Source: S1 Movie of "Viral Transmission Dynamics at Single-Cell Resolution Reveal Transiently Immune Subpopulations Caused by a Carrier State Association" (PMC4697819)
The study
The authors follow the temperate phage P22 through populations of its bacterial host, Salmonella Typhimurium, by live single-cell fluorescence microscopy, tracking where phage chromosomes are and what becomes of the cells.

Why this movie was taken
It follows host cells over many generations with phage around them. The host is LT2 lacking the pSLT plasmid and carrying pALA2705, which expresses GFP-ParB. GFP-ParB (green) binds the parS sequence engineered into the phage chromosome: a cell without phage DNA should show diffuse green, a cell with phage DNA a focus or cloud. An exponential culture was infected with P22 Δint parS (cannot integrate into the host chromosome; MOI 0.1), grown semi-continuously for 5 h, then plated on an agar pad seeded with additional P22 parS. Either phage could enter cells and be labelled. Single panel, phase contrast merged with GFP, 30°C. The printed clock gives time after plating, 80 to 845 min, about 15 min per frame if evenly spaced. Scale bar 5 µm; doubling time about 55 min.

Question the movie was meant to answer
Do cells of the growing lineage acquire phage DNA, and if so when, where, and what happens to them?

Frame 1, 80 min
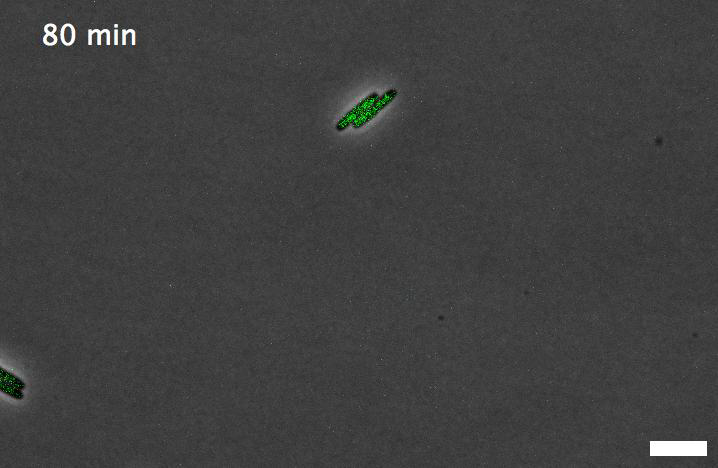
Salmonella and the temperate phage P22 meet here on a solid surface where the host's descendants stay together, so any infection can be assigned to a lineage. In other work, P22 uses its tailspikes to bind and cleave the O-antigen of the lipopolysaccharide, then injects linear DNA that circularises inside the cell. The phage then either replicates and lyses the host or represses its lytic genes and persists, usually by integrating. The Δint phage from the earlier infection cannot integrate, so a non-replicating copy would pass to only one daughter at each division. The P22 parS in the pad can integrate. GFP-ParB gathers on parS from either phage, so it reports the presence of phage DNA but not which phage supplied it.

At 80 min a few rods lie side by side in a compact microcolony, as expected if a founder has divided once or twice since plating; a second small group sits at the field edge. GFP-ParB is spread through their cytoplasm with no distinct focus, and its graininess looks like noise. These cells therefore show no detectable phage DNA and all appear intact. That does not reveal whether they are susceptible: free virions are too small to see, and cells without phage DNA could be uninfected, resistant, or carrying proteins inherited from an infected ancestor.

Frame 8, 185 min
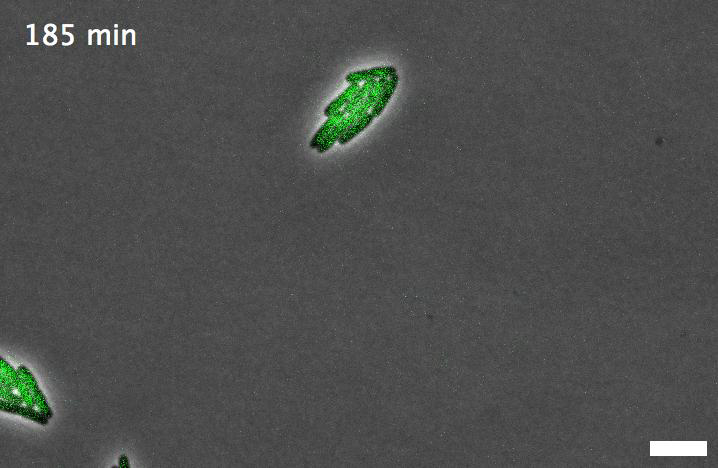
The lineage keeps growing and dividing with phage in the pad. Its area rises roughly three- to fourfold in 105 min, close to the two doublings expected at a 55 min doubling time, so host growth shows no obvious cost. By 110 min the side-by-side rods have pinched near mid-length, consistent with near-synchronous division of sisters. Their daughters then elongate against each other, slide out of line and pack into a broader patch by 185 min. Pushing between growing, adhering neighbours probably drives this rearrangement.

GFP-ParB remains diffuse, with no convincing focus or cloud; the whitish spots at cell junctions are probably phase-bright gaps, not phage DNA. The stronger overall signal may reflect reporter expression or display scaling.

No cell visibly lyses. A productive infection already under way at 80 min would probably have burst its host by now, but the cells may simply not have met phage, so resistance remains unproven.

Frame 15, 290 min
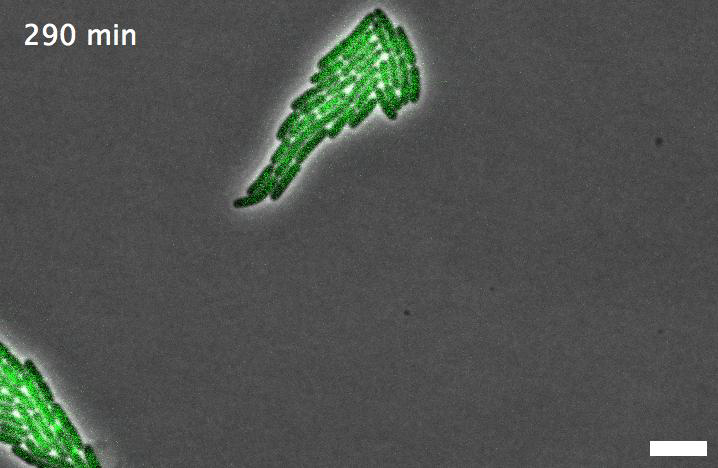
The main lineage completes nearly two more doublings, its area rising about 3.4-fold in 105 min, so its cells still divide without obvious cost. Growth is faster than the packed sheet can relax: between 230 and 260 min a file of cells along one flank swings out of alignment and forms a chevron, probably by buckling under compression, while the opposite end extends into a narrow tail. GFP-ParB stays diffuse here, and the whitish spots sit at cell-to-cell gaps, supporting the earlier phase-bright reading.

Phage acts first in the small third group at the field edge. One member gathers GFP-ParB into a distinct patch at its tip by 230 min and keeps it through 245 min, which marks phage DNA inside. By 260 min its longer neighbour, which showed no patch in the visible part, is gone and faint debris lies where its tip was, while a rod with a patch remains. Phage-induced lysis is the probable cause, although only the ends of these cells are in the field.

Such a burst would release virions beside the adjacent microcolony. By 290 min one or two bright GFP-ParB spots appear in that microcolony, at the end facing the third group, so phage DNA may already be entering it. The main lineage, farther away, shows nothing comparable.

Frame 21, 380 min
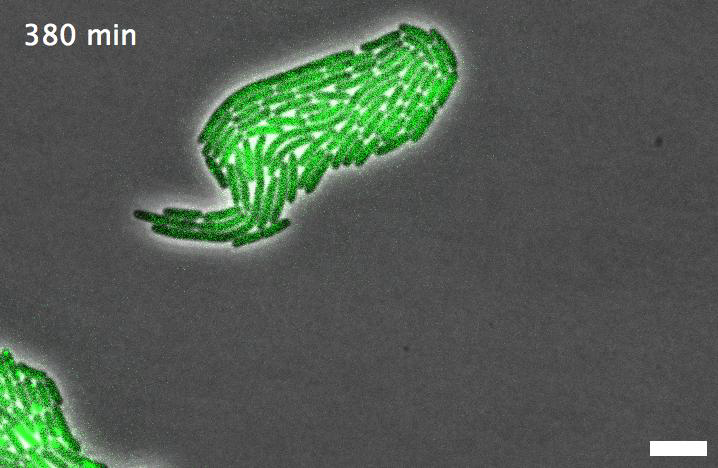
The two colonies now differ: the neighbouring microcolony takes up phage DNA while the main lineage still shows none. By 305 min distinct GFP-ParB foci stand out at the neighbour's end where the third group lay, and by 350 to 380 min some have become larger clouds, as expected if phage DNA replicates. Its flank swings and recedes, and its visible area falls by about a third between 290 and 320 min; cells lost outside the field could explain this, but so could reorientation. Virions from the third group's probable burst are a likely source.

Infectious phage is therefore active within about 15 µm of the main lineage's tail by 380 min, yet GFP-ParB forms no convincing focus in roughly a hundred cells there. The same display reveals the neighbour's foci, so the absence is real at this sensitivity. Reduced susceptibility, for example from inherited immunity proteins, becomes more plausible, but too few virions may have crossed the gap.

The main lineage meanwhile grows about 2.5-fold in 90 min, against threefold expected; overlap in the crowded interior could hide some growth. By 320 min the tail folds where it narrows, and by 380 min rods beside the fold curve and fan apart. Compression from elongating cells, with the tail anchored by adhesion, probably drives this buckling. The bright wedges open as neighbours splay, with no cell seen to burst, so they are gaps rather than lysis sites.

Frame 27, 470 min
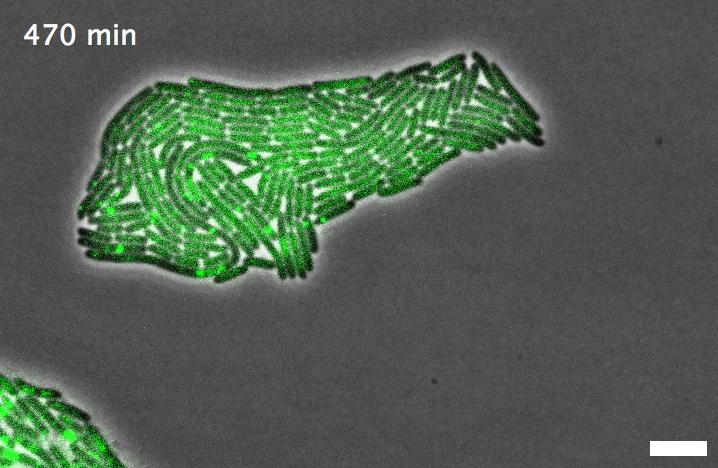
Phage DNA has now entered this lineage, after more than five hours in which its cells divided without clear infection. One cell at the fold's outer edge may hold a focus at 395 min. GFP-ParB gathers into distinct foci inside the fold by 410 min and in cells along the tail's outer edge by 440 min. By 470 min roughly a dozen or more foci and small clouds are scattered through the fold and tail, about half of them in the third of the colony nearest the infected microcolony and very few at the far end. Their appearance in separated cells suggests several independent entries, while larger clouds may contain replicating phage DNA.

The neighbouring microcolony has carried foci and clouds for over 100 min, and by 470 min a grey, hazy gap replaces cells inside it, probably a lysis site. Its virions are a likely source, given the bias of entry toward that side, though pad phage cannot be excluded.

This rules out stable resistance of the whole lineage. Growth may have diluted inherited immunity proteins, but a late rise in local phage number would look similar. No cell of this lineage visibly lyses.

The colony doubles in area in 90 min, more slowly than before, while its buckled rods curl into a swirl and absorb the tail. The diffuse signal dims abruptly in both colonies, probably from display rescaling.

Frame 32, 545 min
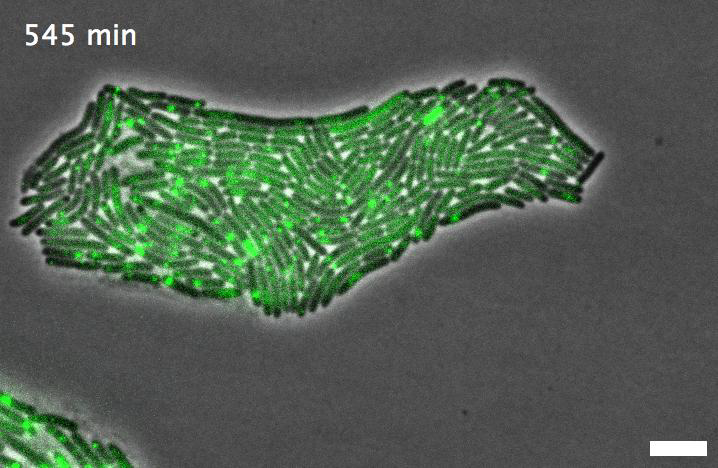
Infection is now spreading through the lineage, and some cells are probably completing the lytic cycle. By 485 min a grey, ragged gap replaces cells in the inner swirl where a bright GFP-ParB cloud lay at 470 min. Unlike the clean wedges between splayed rods, it looks like a lysis site. Neighbours close it by 500 min, and more such gaps open there by 530 and 545 min, while the curved cells at the base of the fold give way to hazy material along that flank, probably debris.

Foci rise from a dozen or so to about a hundred. At 485 min half of them lie in the third of the colony nearest the infected microcolony; by 545 min this bias has weakened and they reach the far end. Virions released by bursting neighbours would explain this advance, though pad phage may contribute. In the distal arm, a small spot seen at 485 min expands to fill much of a cell by 545 min, as expected if phage DNA replicates and recruits more GFP-ParB. Cells with small foci could still be early in infection or carrying repressed phage.

Area grows only about 1.4-fold in 75 min; lysis, crowding and overlapping cells could all contribute.

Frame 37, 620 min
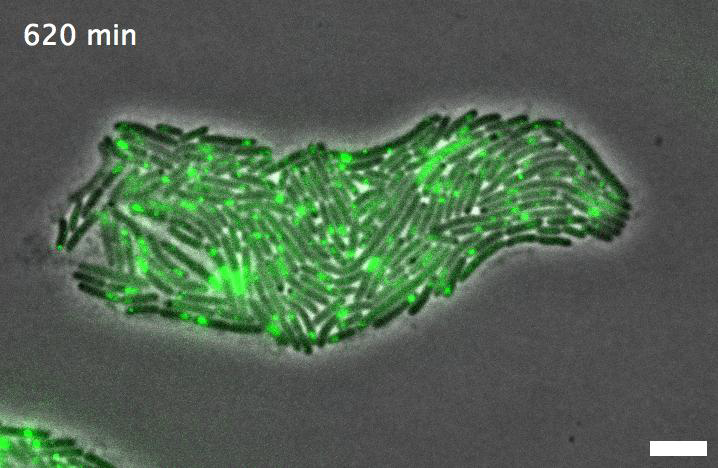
Lysis now roughly offsets growth. The colony's area barely changes over 75 min, when uninfected growth should give about 2.5-fold, and crowding or overlap alone cannot explain the loss of cells at its margins. By 560 min hazy debris replaces much of the long file along the concave flank, leaving neighbours end-on to the edge. The end nearest the swirl then recedes, with debris outside it, while inner gaps open and shift as surviving rods slide in, so gap area underestimates deaths.

Infected cells differ in timing. Most carry small foci, compatible with recent entry or repressed phage. Beside the swirl, one GFP-ParB cloud becomes a cluster of bright cells, probably because phage DNA replicates in adjacent hosts. The distal-arm cloud instead lengthens to roughly 6 µm, within a cell that remains intact 135 min after its spot appeared. Lysis may be delayed there, so a large cloud does not guarantee prompt bursting. Many distal rods still elongate and arch together.

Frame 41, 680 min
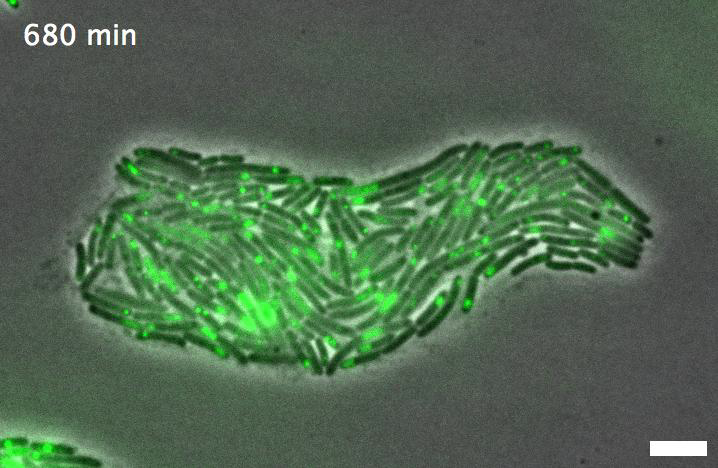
Lysis and growth remain nearly balanced, and the colony's outline changes little over an hour. The long-lived distal-arm cell probably finally bursts: its GFP-ParB cloud is intact at 635 min but gone by 650 min, 150 to 165 min after its spot appeared. General dimming cannot explain this, because the swirl cluster stays bright. The earlier large cloud therefore probably marked slow lytic replication.

Between 635 and 650 min, several central rods also give way to a broad gap filled with faint GFP haze, probably cytoplasm released by lysis. Only small foci and diffuse signal were evident there beforehand, so a large cloud need not be visible before death, at least at 15-min sampling. Neighbours slide and grow into the space, largely closing it by 680 min. Another gap opens just inside the convex flank.

Infection continues: at the notch, a compact focus spreads along its cell, consistent with replicating phage DNA. Many rods still lack foci and look intact, whether uninfected or transiently immune.

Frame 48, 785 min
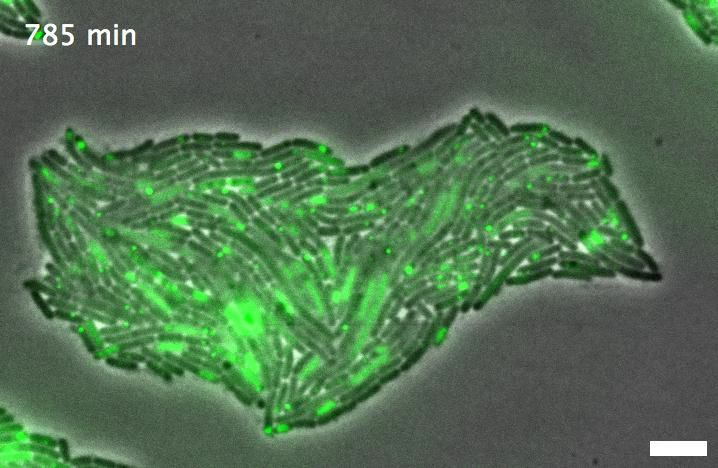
Growth now outpaces lysis. The colony's area rises about 1.4-fold in 105 min, mostly after 710 min, still far below the nearly fourfold expected of uninfected growth; crowding and continuing deaths could both contribute. Rods at the convex vertex multiply into a tightly packed comb, and aligned files push the blunt end outward over its old debris. Inner gaps narrow, with no new lysis breach as broad as the one at 650 min, although isolated deaths could be missed.

The population is becoming enriched for cells without visible phage DNA. Bright foci do not increase after 725 min although the colony expands, so their density falls; at the blunt end's corner one bright focus stays single while short, focus-free rods multiply beside it. In other work, P22 can persist as an unintegrated chromosome that one daughter inherits at each division (PMC3573128), which would fit, though no dividing carrier can be followed here. Transient immunity or escape from infection could let the focus-free cells grow. Some cells with foci could instead be lysogens of the integrating pad phage, since foci alone cannot establish integration.

Several cells between swirl and arm carry GFP-ParB along much of their length and look intact through 785 min. The swirl cluster has also stayed bright for over two hours, so such clouds need not mean commitment to lysis, though stacked cells or turnover could sustain it.

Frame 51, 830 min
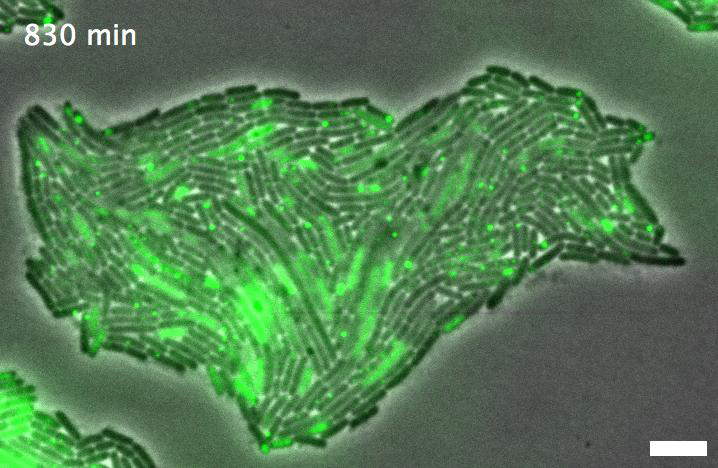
The lineage is now repopulating mainly with cells that show no phage focus. Its area grows by roughly a quarter in 45 min, against about 1.75-fold for unimpeded growth, and new files push out along the concave flank, the blunt end and the arm. No broad lysis breach opens, and many inner gaps close.

Bright GFP-ParB foci meanwhile stay at about a hundred, so they become sparser as the colony expands around them. An integrated prophage would be copied to every daughter, so widespread lysogeny looks less likely than dilution of non-replicating phage DNA inherited by one daughter, although lysis, new entries or faint foci below detection could distort the count. An end-to-end pair of foci near the notch persists without multiplying among focus-free rods, but division of its host cells cannot be followed.

Near the arm's tip a large cloud shrinks to a compact patch while the surrounding rods stay in place. Loss of one infected cell from a stack or condensation of its phage DNA would look alike, so this is not clear evidence of lysis. The swirl cluster stays bright. Beside it, a dark cell-like strand reaches at least 15 µm without a visible septum, perhaps a division-blocked filament.

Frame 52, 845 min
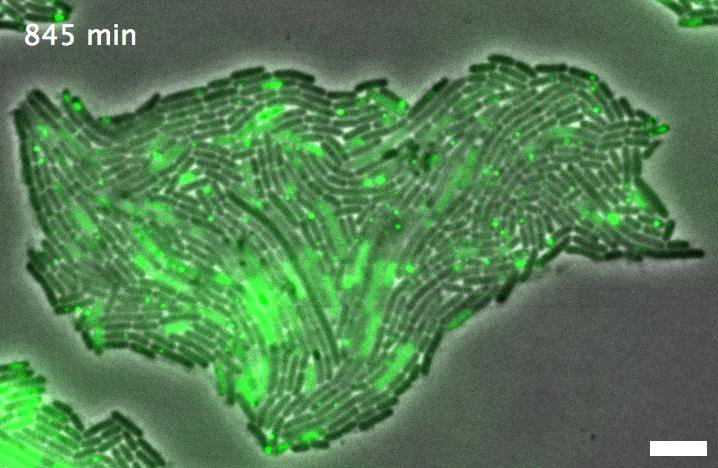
The lineage ends the movie still expanding, with phage DNA confined to a minority of its cells. Area grows by somewhat under a tenth in 15 min, against roughly a fifth for unimpeded growth, as rods along the convex flank and arm tip push outward. No new broad lysis gap opens. Dark specks now stand out near the notch and above the swirl, perhaps cells forced out of the plane, so area may understate growth.

Most clouds, including the swirl cluster, persist, as do the paired foci near the notch. The number of bright foci is unchanged from 830 min, in line with phage DNA that is kept but not copied to every daughter; new entries balanced by lysis could give the same number, so dilution remains unproven. The long strand still shows no septum, supporting a division-blocked filament.

Overall, cells that grew without detectable phage for over five hours acquired phage DNA in scattered places, after a neighbouring colony had been infected. Some then probably lysed, while others survived and multiplied. Transient inherited immunity would fit, but delayed phage arrival remains possible.

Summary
P22 injects its DNA into Salmonella and then either replicates and lyses the host or persists. GFP-ParB gathers on parS, so foci and clouds mark cells carrying phage DNA. From 80 to 380 min the lineage grew from a few rods to over a hundred, near its normal rate for most of that time. It folded under its own growth pressure, and its GFP-ParB stayed diffuse. Phage acted first nearby: a third group at the field edge showed a GFP-ParB patch at 230 min and lost a cell by 260 min, and the adjacent microcolony carried clear foci from 305 min. In the main lineage clear foci appeared at 410 min in the fold, reached the tail by 440 min, and spread from the side facing that microcolony to the far end by 545 min, probably helped by virions from bursting cells. Ragged gaps and marginal debris indicate lysis from about 485 min. Between 545 and 680 min cell loss roughly balanced growth, and one arm cell lost its cloud 150 to 165 min after its spot appeared. After 710 min expansion resumed, largely through cells without a visible focus, while a minority kept foci or clouds to 845 min.

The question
The movie answers partly. Cells of the growing lineage clearly acquired phage DNA: GFP-ParB was diffuse through 380 min, formed scattered foci from 410 to 470 min, and numbered about a hundred foci by 545 min. Acquisition began in separated cells of the fold and tail, mostly on the side nearer an already infected microcolony, then became colony-wide. Some infected cells probably lysed (gaps at 485–545 min; arm cell at 635–650 min), while others kept foci or clouds and looked intact for hours. The frames do not show which phage entered, whether any integrated, or why entry came so late. Loss of inherited immunity and a late rise in local phage both fit. Packing prevents tracing most fates.

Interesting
1. The main lineage stayed free of clear foci for about 100 min after the neighbouring microcolony had them, then acquired phage DNA in several cells within an hour. P22 carriers pass proteins to phage-free siblings, which dilute them as they divide (PMC3573128); immunity proteins inherited this way could set the delay, but this is a guess, and distance from the burst could also explain it. Test: add phage at a known time to lineages with and without an infected ancestor, and label virions to see adsorption.

2. Bright foci did not increase after 725 min while the colony's area grew about 1.7-fold. Phage DNA kept by one daughter would do this, whereas a prophage copied to every daughter would not; balanced lysis and new entry is the alternative. I am fairly confident of the bright-focus count, less so of faint foci. Test: follow carriers in microfluidic channels, and compare integrating and Δint phage.

3. Some GFP-ParB clouds, including the swirl cluster, lasted hours without obvious lysis, and a cell-like strand over 15 µm long lay beside that cluster late on, with no visible septum. Stalled replication, a delayed lytic programme or a phage-induced division block could be involved. Persistence of the bright region is fairly certain; that it is the same cells, or that the strand is one cell, is not. Test: use reporters for lytic genes and repressor, stain membrane and DNA, and image FtsZ and an SOS reporter.

